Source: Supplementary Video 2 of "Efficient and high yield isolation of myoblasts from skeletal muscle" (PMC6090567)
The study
The authors let muscle progenitor cells (myoblasts) grow out of minced mouse hindlimb muscle onto matrigel-coated dishes in a high-serum medium with chicken embryo extract and bFGF. They remove fibroblasts by brief plating on collagen, expand the myoblasts, and test whether they can still differentiate.

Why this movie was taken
It belongs to the differentiation test. Myoblasts are grown to confluence, then switched to a low-serum differentiation medium (DMEM, 5% horse serum), for 5 days in the paper's experiments, to promote fusion into long multinucleated myotubes. The movie is a single greyscale transmitted-light view of the living culture (probably phase contrast), with no fluorescent marker. No stimulus is described. Mouse strain, donor age, exact culture day, frame interval and duration are not given for this clip. There is a scale bar, but its length is not printed; many frames are repeats.

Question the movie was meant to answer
What, if anything, do the cells in the differentiated culture do during the recording, and where in the field?

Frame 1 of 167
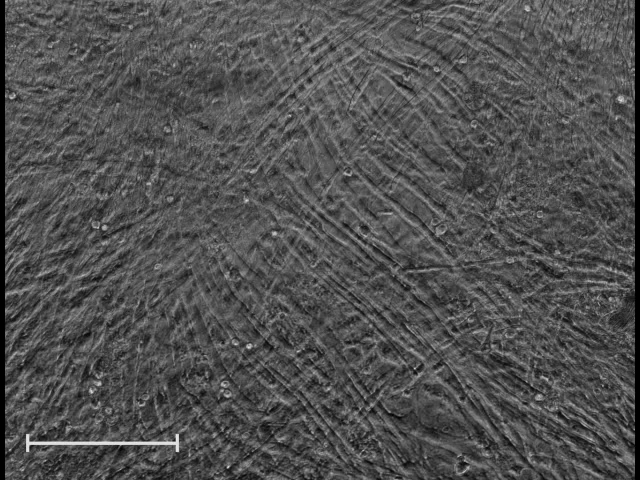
The culture is a dense sheet of muscle progenitors that has largely progressed from dividing single cells to differentiated muscle. In low-serum medium, myoblasts are known to leave the cell cycle, switch on myogenin and then muscle structural genes, align, and fuse through Myomaker and Myomerger into multinucleated myotubes. These then assemble actin and myosin into sarcomeres and build the membrane and calcium-release machinery that couples excitation to contraction. Cultured mouse myotubes can later twitch without a nerve, usually when spontaneous depolarisation releases calcium from the sarcoplasmic reticulum.

Here, long, parallel, smooth-edged cells run in bundles through the centre and lower right of the field, and bundles with different headings cross one another, as expected when neighbouring cells align locally with no tendon or nerve to set a common axis. Their length fits myotubes, although nuclei and striations cannot be resolved, so fusion is inferred. Finer, shorter aligned cells on the left are probably unfused myoblasts, thin myotubes or remaining fibroblasts. The scattered small round bodies are probably loosely attached or dying cells.

The recording can test whether these myotubes are functional: contraction would appear as brief, repeated shortening along a fibre, tugging its neighbours. One still frame cannot show whether any are active.

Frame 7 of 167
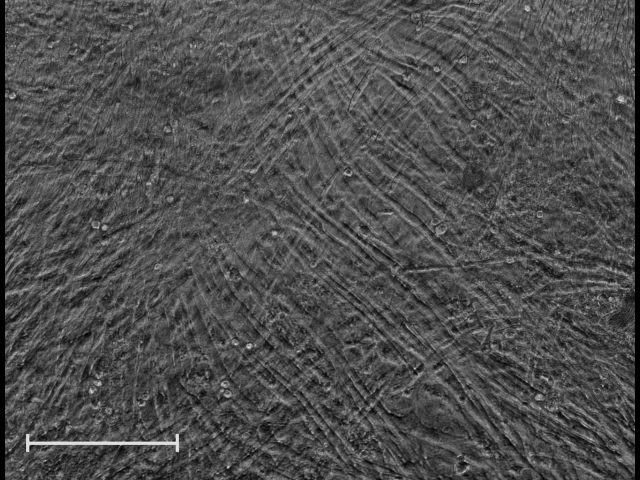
The myotubes are mechanically quiet over this interval. No fibre shortens, and neither the crossing bundles nor the long fibre running across them toward the right edge shifts. The small round bodies lying on the sheet, which would be dragged by any pull beneath them, also keep their places.

This does not show that the cells cannot contract. In other cultures of mouse myotubes, spontaneous twitches are intermittent: between them, the membrane stays polarised and the sarcoplasmic reticulum holds its calcium, so the thin filaments remain switched off. These fibres could be resting in that way, or they could still lack working sarcomeres or excitation–contraction coupling. The interval may also be very short, since many frames are repeats. For now, the stillness mainly provides a resting baseline against which a later twitch could be recognised.

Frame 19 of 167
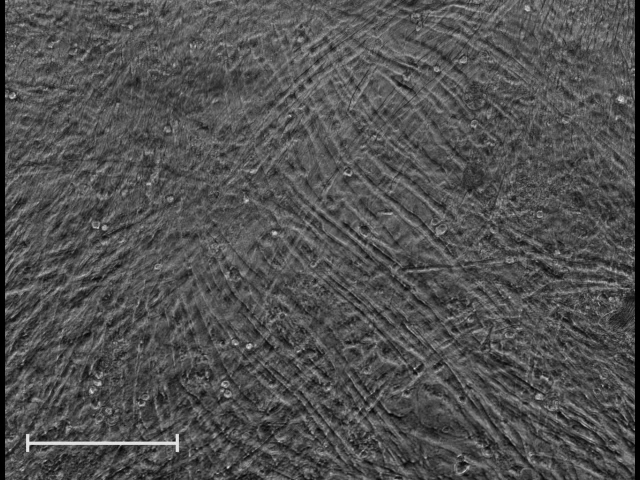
The myotubes twitch once: the fan and the long diagonal bundle shorten together about midway through the interval and have largely relaxed by its end. From frame 13 to 18 the two ends of the diagonal bundle move toward each other, the upper part sliding down its length while the lower-right fibres slide up it. At the same time the narrow end of the fan is drawn toward its spreading end. The shift is tiny, well under a hundredth of the scale bar, yet it involves over a third of the field. The fibres in the upper right do not move, so the dish has not drifted.

Two ends of a bundle approaching each other and then parting is what a contraction does; migration or a slipping adhesion would not reverse so quickly. Probably calcium left the sarcoplasmic reticulum, freed myosin to pull on actin, and was pumped back. In other mouse cultures, primary myotubes likewise contract without a nerve, driven by spontaneous calcium and voltage changes (PMC6190753). The small excursion fits fibres held nearly isometric by matrigel and neighbours. Calcium is not imaged here, so that step is inferred.

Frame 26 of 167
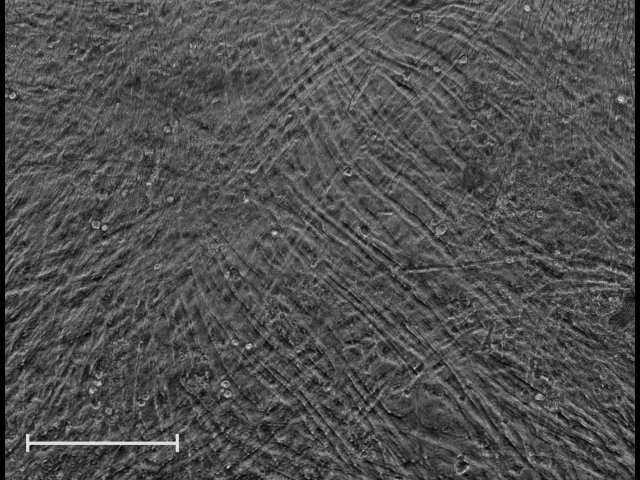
The myotubes rest between contractions. The fan and the finer cells keep the positions they recovered after the twitch, and no new pull begins. The lower-right fibres are the last to settle: a small remaining displacement there, about a quarter of the twitch, disappears by frame 25, while the fan had already recoiled.

The slower return at the lower-right end may mean that its fibres let go of actin later, or that a more compliant patch of sheet there creeps back passively. Probably calcium is again stored in the sarcoplasmic reticulum and few myosin heads are bound. Resting fibres can still carry steady tension through their adhesions, so stillness does not mean absence of force.

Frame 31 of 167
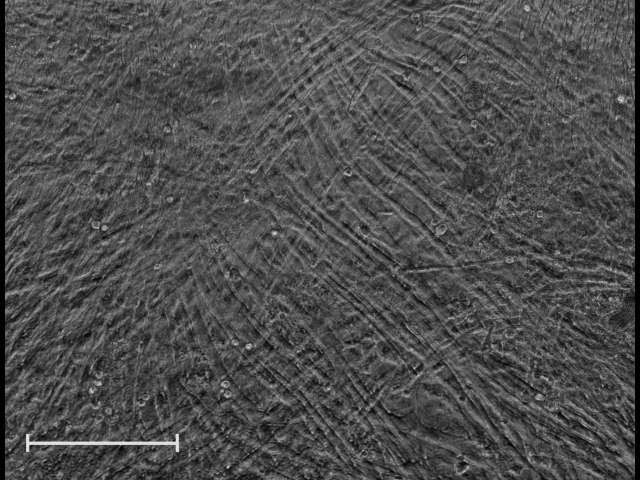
A second, weaker movement begins, this time among the finer aligned cells near the left edge. At frame 31 they slide a very small way along their own length, toward the lower left, and the bundles beside the spreading end of the fan shift slightly sideways toward the fan. The narrow end of the fan, the diagonal bundle and the upper-right fibres stay at rest, so this is a local pull and not drift.

The finer cells move while the fan beside them is still, so they are not simply being dragged by it. Some of them are therefore probably thin contractile myotubes, or are attached to myotubes just beyond the field, because unfused myoblasts and fibroblasts would not be expected to twitch. The shift is only slightly above the residual jitter and involves about a seventh of the field; whether it reverses will decide if it is a contraction.

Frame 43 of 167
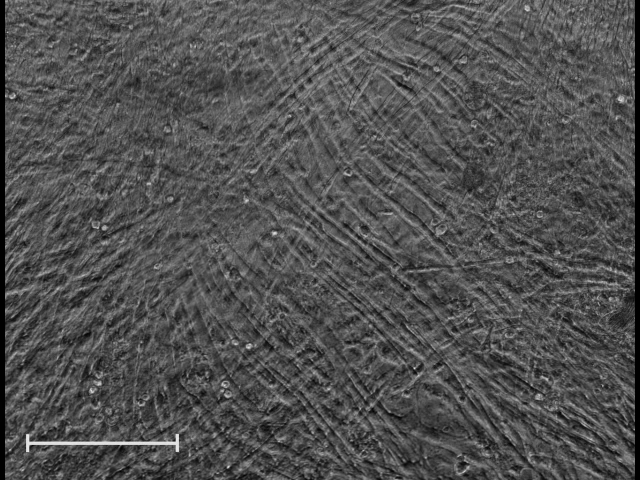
The contraction passes from the finer cells to the fan and the diagonal bundle, and then the sheet relaxes. The left-hand cells hold their displacement up to frame 36. At frame 37 most of that pull has eased, while the narrow end of the fan now moves toward its spreading end and the two ends of the diagonal bundle draw together. By frame 43 all of these have returned nearly to rest. The upper-right fibres have not moved.

This is a second twitch of the same fibres that shortened around frame 13, and weaker. Its two steps suggest that different groups of myotubes contract at slightly different times, either because excitation reaches one group after the other or because each sets its own timing. Full recoil argues for myosin releasing actin after calcium reuptake and against a lasting rearrangement of the sheet.

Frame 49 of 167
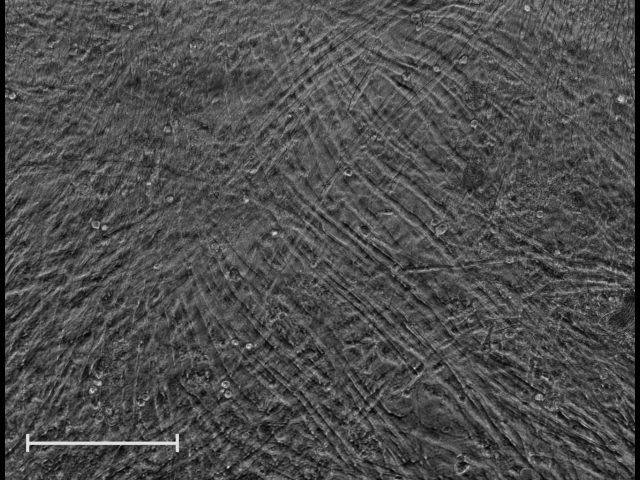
The myotubes rest again, with the fan, the diagonal bundle and the finer cells all holding their recovered positions and no pull beginning. The sheet has come back to the same place after two twitches, so its adhesions to matrigel and to neighbouring cells probably behave elastically at this small strain.

A new image appears only about every sixth frame, and each contraction so far has occupied only one or two distinct images. A very fast twitch could fall between them, so this short pause shows that the fibres relax fully but says little about how quickly.

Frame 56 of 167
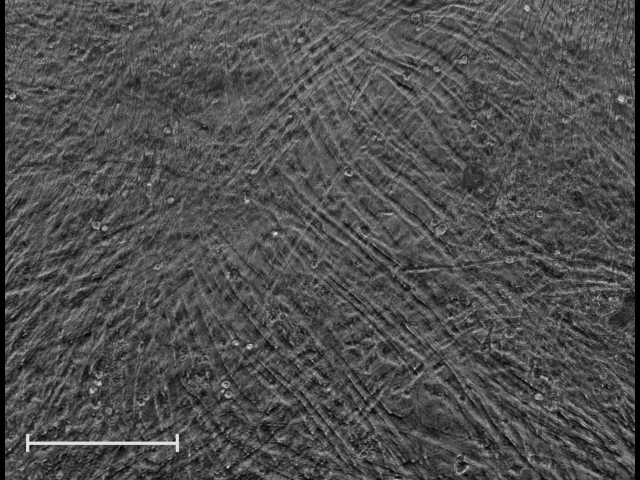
The myotubes contract much more strongly than before. At frame 55 the fan's narrow end and the round bodies around it are pulled toward the spreading end, the two ends of the long diagonal bundle draw together by roughly 0.4% of its measured length, and the finer cells on the left slide downward toward the fan. About two thirds of the field is displaced, yet the upper-right fibres are motionless and the long transverse fibre hardly shifts, so the dish has not drifted.

The sheet is compressed in three places at once, in the lower fan, in the upper part of the diagonal bundle and at its lower-right end, while the cells to the left of the fan are stretched. That pattern fits several groups of myotubes shortening nearly together and pulling slack from their neighbours. Probably each has released calcium and engaged its sarcomeres; the shared timing suggests a common trigger, electrical or mechanical, that the movie does not report. The larger excursion may mean more fibres recruited, or an image caught closer to the peak.

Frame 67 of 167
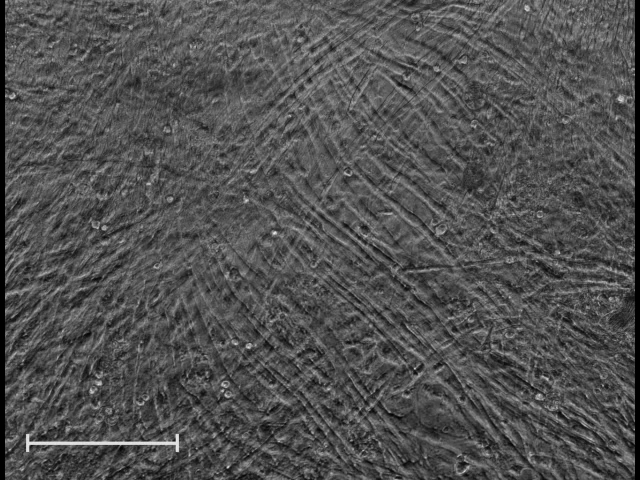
The myotubes relax fully after the strong contraction. By the next distinct image, at frame 61, the fan's narrow end has moved back away from its spreading end, the diagonal bundle has regained its length, and the finer cells have returned. So quick and complete a reversal fits a twitch, with calcium pumped back by SERCA, myosin releasing actin and the stretched matrix and neighbours recoiling. A slipped adhesion or migrating cells would have left an offset.

By frame 67 the finer cells near the left edge again slide a very small way along their length while the fan stays at rest. This resembles the local movement seen at frame 31, before the fan's second twitch, and may be an early sign of another contraction; alone it is barely above the jitter.

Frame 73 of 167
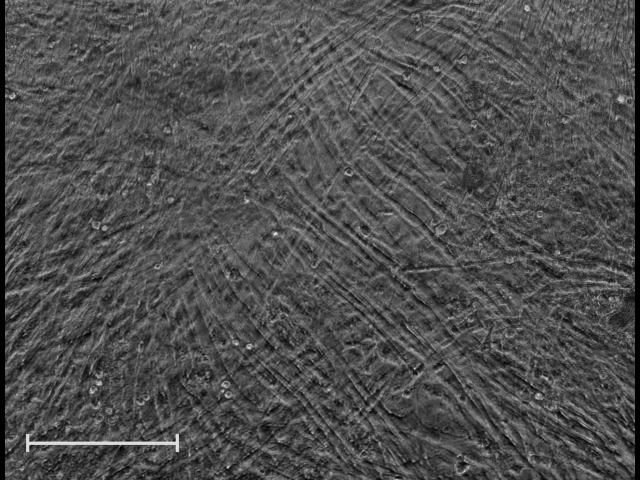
The myotubes contract strongly for the fourth time. At frame 73 the fan's narrow end is again drawn toward the spreading end and the ends of the diagonal bundle approach each other as far as, or slightly farther than, at frame 55. The lower-right fibres move plainly up their length, and the finer cells on the left shift toward the fan. About two thirds of the field takes part, while the upper-right fibres stay still.

The same groups shorten in nearly the same pattern, so the same myotubes are probably firing again rather than new ones being recruited at random. The fan's three latest contractions are each separated by about 18 frames, the first hint of a rhythm. As at frame 37, a small movement of the left-hand cells came just before. In other mouse myotube cultures, sodium, calcium and calcium-activated potassium currents together generate repetitive firing (PMC6190753); similar pacemaking is likely here but is not measured.

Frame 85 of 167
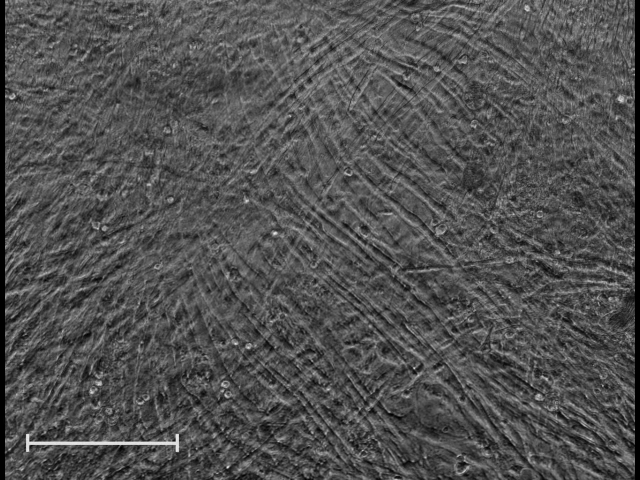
The myotubes relax and then contract again, but with a different group in the lead. By frame 79 the fan, the diagonal bundle and the finer cells have returned close to rest. At frame 85 the finer cells on the left slide strongly along their length, toward the lower left, and the bundles beside the fan's spreading end are pulled down toward the fan. The fan's narrow end follows at about half its earlier excursion, while the diagonal bundle hardly shortens. The upper-right fibres stay still.

Two partly separate contractile groups therefore share this sheet: one on the left with the lower central bundles, the other made up of the diagonal bundle and its lower-right end. The finer cells are not mere passengers, because they can move farther than the fan. Probably excitation has started among the left-hand myotubes this time and has not yet reached, or not yet activated, the diagonal bundle.

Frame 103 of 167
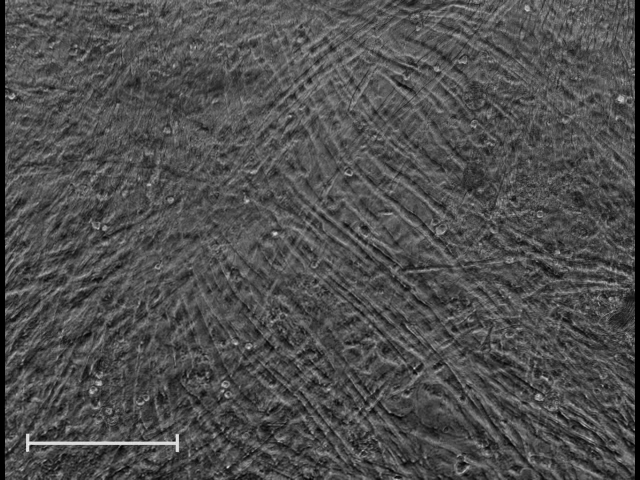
The contraction that began on the left passes to the diagonal bundle, the sheet relaxes, and another strong twitch follows. At frame 91 the left-hand cells have mostly recoiled, the fan is still slightly drawn, and the two ends of the diagonal bundle now approach each other. By frame 97 everything is at rest. At frame 103 the fan, the finer cells, the lower central bundles and the diagonal bundle all shorten together, moving about two thirds of the field, while the upper-right fibres remain still.

This repeats the order seen from frame 31 to 37, left-hand group first and diagonal bundle second, so the lag is probably a property of the culture. Action potentials recorded in mouse myotube cultures cross the sheet at around 0.6–1.1 m/s and start from varying sites (PMC6190753). A lag of a whole image may therefore be longer than simple conduction would give, and could reflect groups with their own slow contraction times or separate pacemakers. The twitch at frame 103 comes 18 frames after the one at frame 85, close to the earlier spacing.

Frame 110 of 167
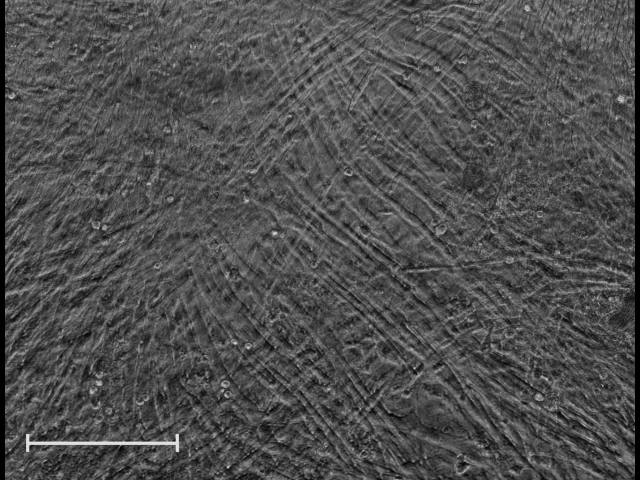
The myotubes are relaxing, and the two contractile groups let go at different times. The strong pull is held in the picture until frame 108. In the new image at frame 109 the finer cells on the left have almost recovered and the fan has given back about three quarters of its displacement. The diagonal bundle still keeps more than half of its shortening, and its lower-right end remains drawn up.

The fan's narrow end and the bodies around it move away from the spreading end, which is recoil. The diagonal bundle's slower release suggests that its fibres fired later or relax more slowly, perhaps because calcium reuptake is less developed there; the movie cannot distinguish these. The still upper-right fibres again exclude drift.

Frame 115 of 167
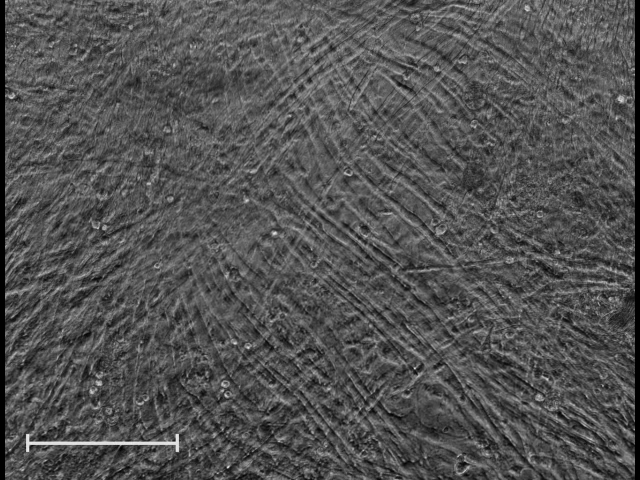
The myotubes finish relaxing and the whole sheet is at rest by frame 115. The last shortening of the diagonal bundle and of its lower-right end disappears, and the fan's narrow end and the finer cells return to the places they held between earlier twitches.

Returning to the same configuration after each contraction identifies this as the resting state, with calcium probably back in the sarcoplasmic reticulum and few myosin heads bound. It also argues against a steady opposing pull or slow slackening. The lower-right fibres, as the last to let go, belong to the active population.

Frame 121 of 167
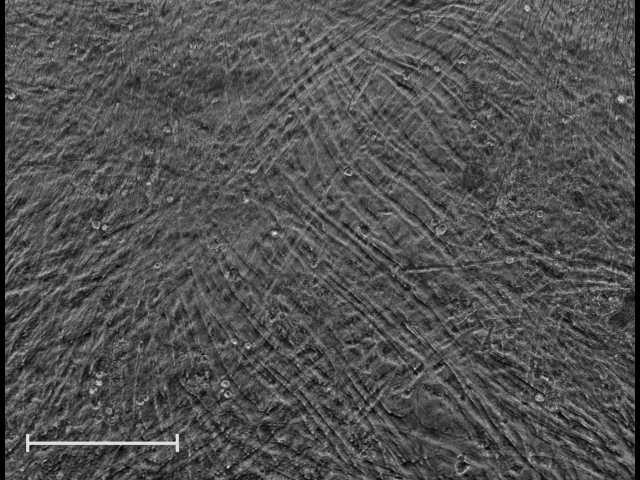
The myotubes did not visibly contract and remain at rest. The fan, the diagonal bundle and the lower-right fibres keep the positions they reached after relaxing. A minute slide of the finer cells at the left edge is no larger than the residual jitter and does not count as a pull.

The fibres are therefore between twitches, probably with the membrane repolarised and calcium stored. With only two or so distinct images here, a very fast contraction could have been missed, but none is needed to explain the interval.

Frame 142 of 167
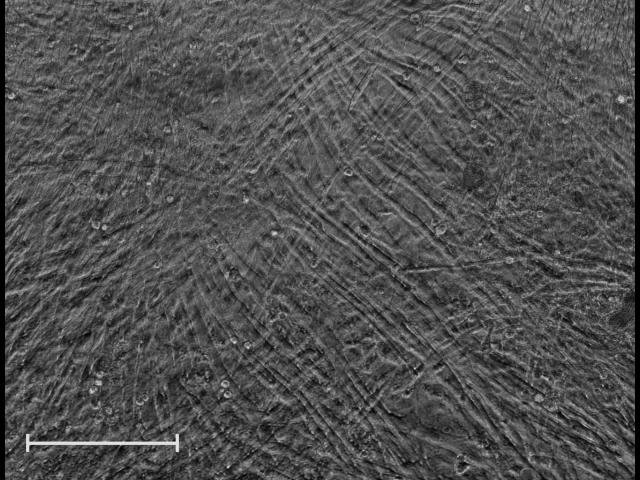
The myotubes contract once more early in the interval and then rest. At frame 127 the fan's narrow end is drawn toward its spreading end and the diagonal bundle shortens almost as far as in the strong twitches at frames 55 and 73. Its lower-right fibres slide visibly up their length, carrying the round body lying on them. About half the field moves, the left-hand cells only a little, and the upper-right fibres not at all. By frame 133 nearly everything has recoiled, leaving a trace of shortening at the lower-right end that fades by frame 139.

This contraction falls mainly on the diagonal-bundle group, with the left-hand group contributing less, as at frame 13. The balance between groups varies from twitch to twitch, which could mean variable recruitment or simply that the images catch different moments of each cycle. The gap since frame 103 is 24 frames, so the rhythm is approximate.

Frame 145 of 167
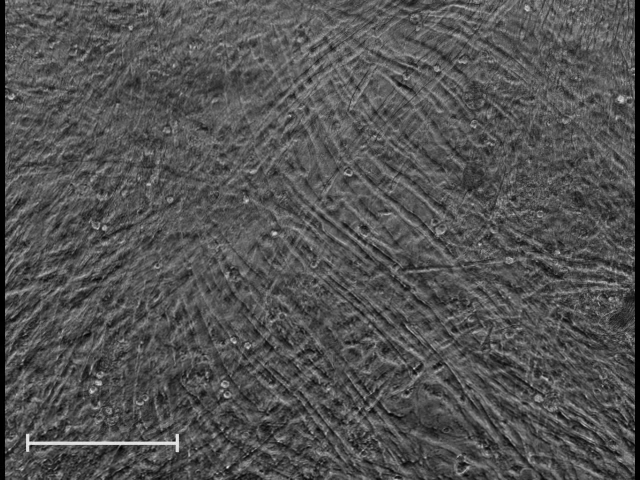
The myotubes begin another contraction, led by the left-hand group. At frame 145 the finer cells on the left slide strongly along their length toward the lower left, and the bundles beside the spreading end of the fan are pulled down toward the fan. The fan's narrow end moves a little. The diagonal bundle has not shortened, and the upper-right fibres are still. About half the field takes part.

The pattern closely repeats that of frame 85, with the same groups moving in the same directions, so it probably reflects the same myotubes firing first again. The onset comes 18 frames after the twitch at frame 127, which fits a roughly regular rhythm. The finer cells move farther than the fan and cannot be its passengers; at least some are probably contractile myotubes.

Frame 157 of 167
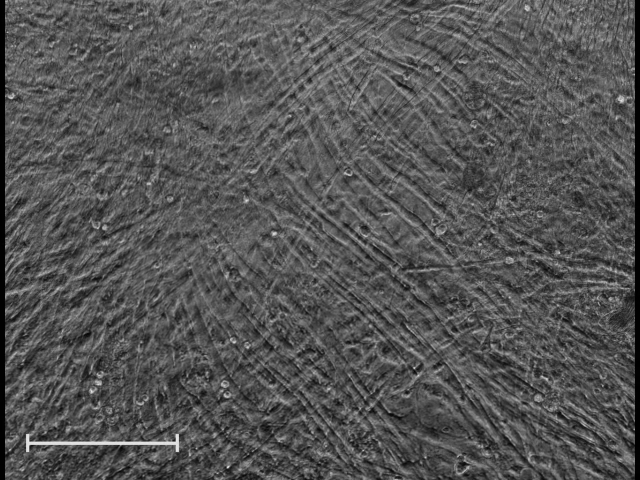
The contraction moves on to the fan and the diagonal bundle, and then the sheet relaxes. At frame 151 most of the left-hand pull has eased. The fan's narrow end is drawn clearly toward its spreading end, and the ends of the diagonal bundle approach each other about as far as in the strongest twitches. By frame 157 the fan and the finer cells have recoiled; only the lower-right fibres keep a small part of their displacement. The upper-right fibres do not move.

This is the third time the left-hand group has led and the diagonal bundle has peaked one image later, after frames 31–37 and 85–91. A repeated order with full recoil supports sequential activation of distinct groups of myotubes. Electrical conduction, stretch of one group by the other, or separate pacemakers that stay roughly in step could all produce it, and none is reported here.

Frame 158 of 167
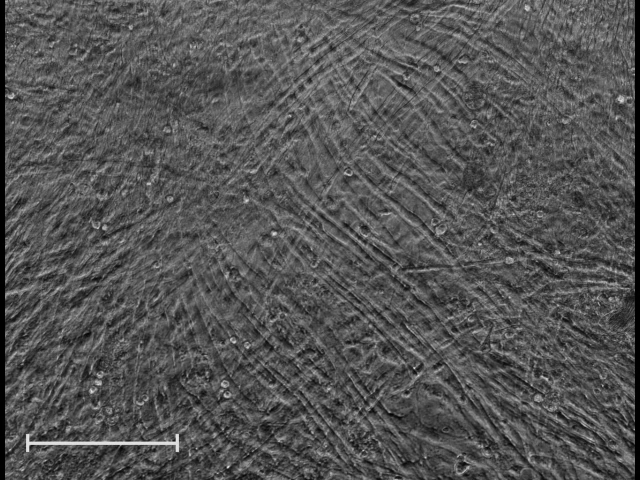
The culture did not visibly change over this single-frame step, and the myotubes remain relaxed. The fan and the finer cells stay in their recovered positions, and the lower-right fibres keep the small remainder of their displacement. This is essentially the same image shown twice, so it adds nothing about how fast the fibres relax or when they will fire again.

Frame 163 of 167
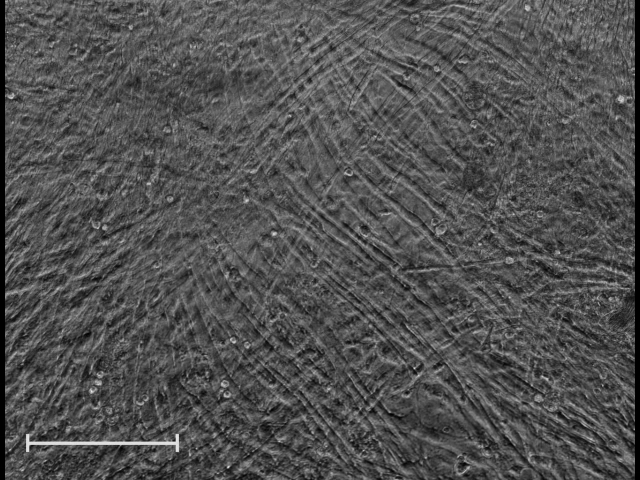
The myotubes complete their relaxation. The lower-right end of the diagonal bundle gives up its last small displacement by frame 163, as it did late in earlier cycles, and the fan and finer cells stay at rest with no new pull.

The sheet has again reached its usual resting arrangement, probably with calcium stored and few myosin heads bound. The lower-right fibres' repeated late return is now a consistent feature. It may mean slower relaxation or later activation there, or simply a more compliant attachment.

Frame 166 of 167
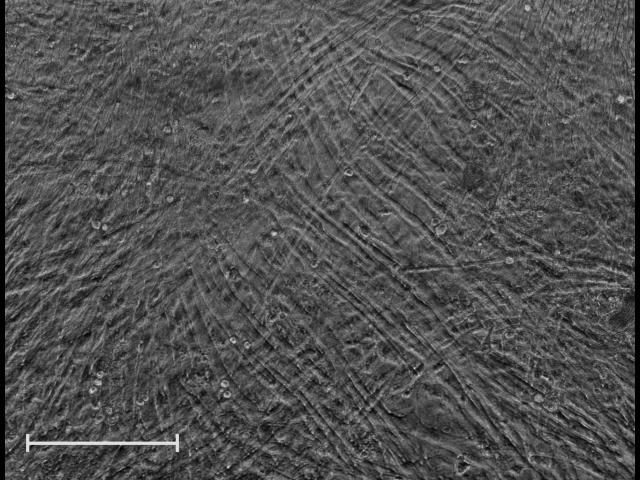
The culture did not visibly change in these last few frames, and the myotubes are at rest. The fan, the diagonal bundle and the finer cells keep their recovered positions, so the recording closes between twitches, about 18 frames after the onset of the last one.

Taken together, the movie shows eight cycles of contraction and recoil in one sheet, so at least some fibres had built working sarcomeres and probably the calcium release and reuptake that drive them. The active fibres include the fan, the diagonal bundle with its lower-right end, and probably some of the finer cells on the left. The upper-right fibres never moved and may be immature, silent or firmly anchored.

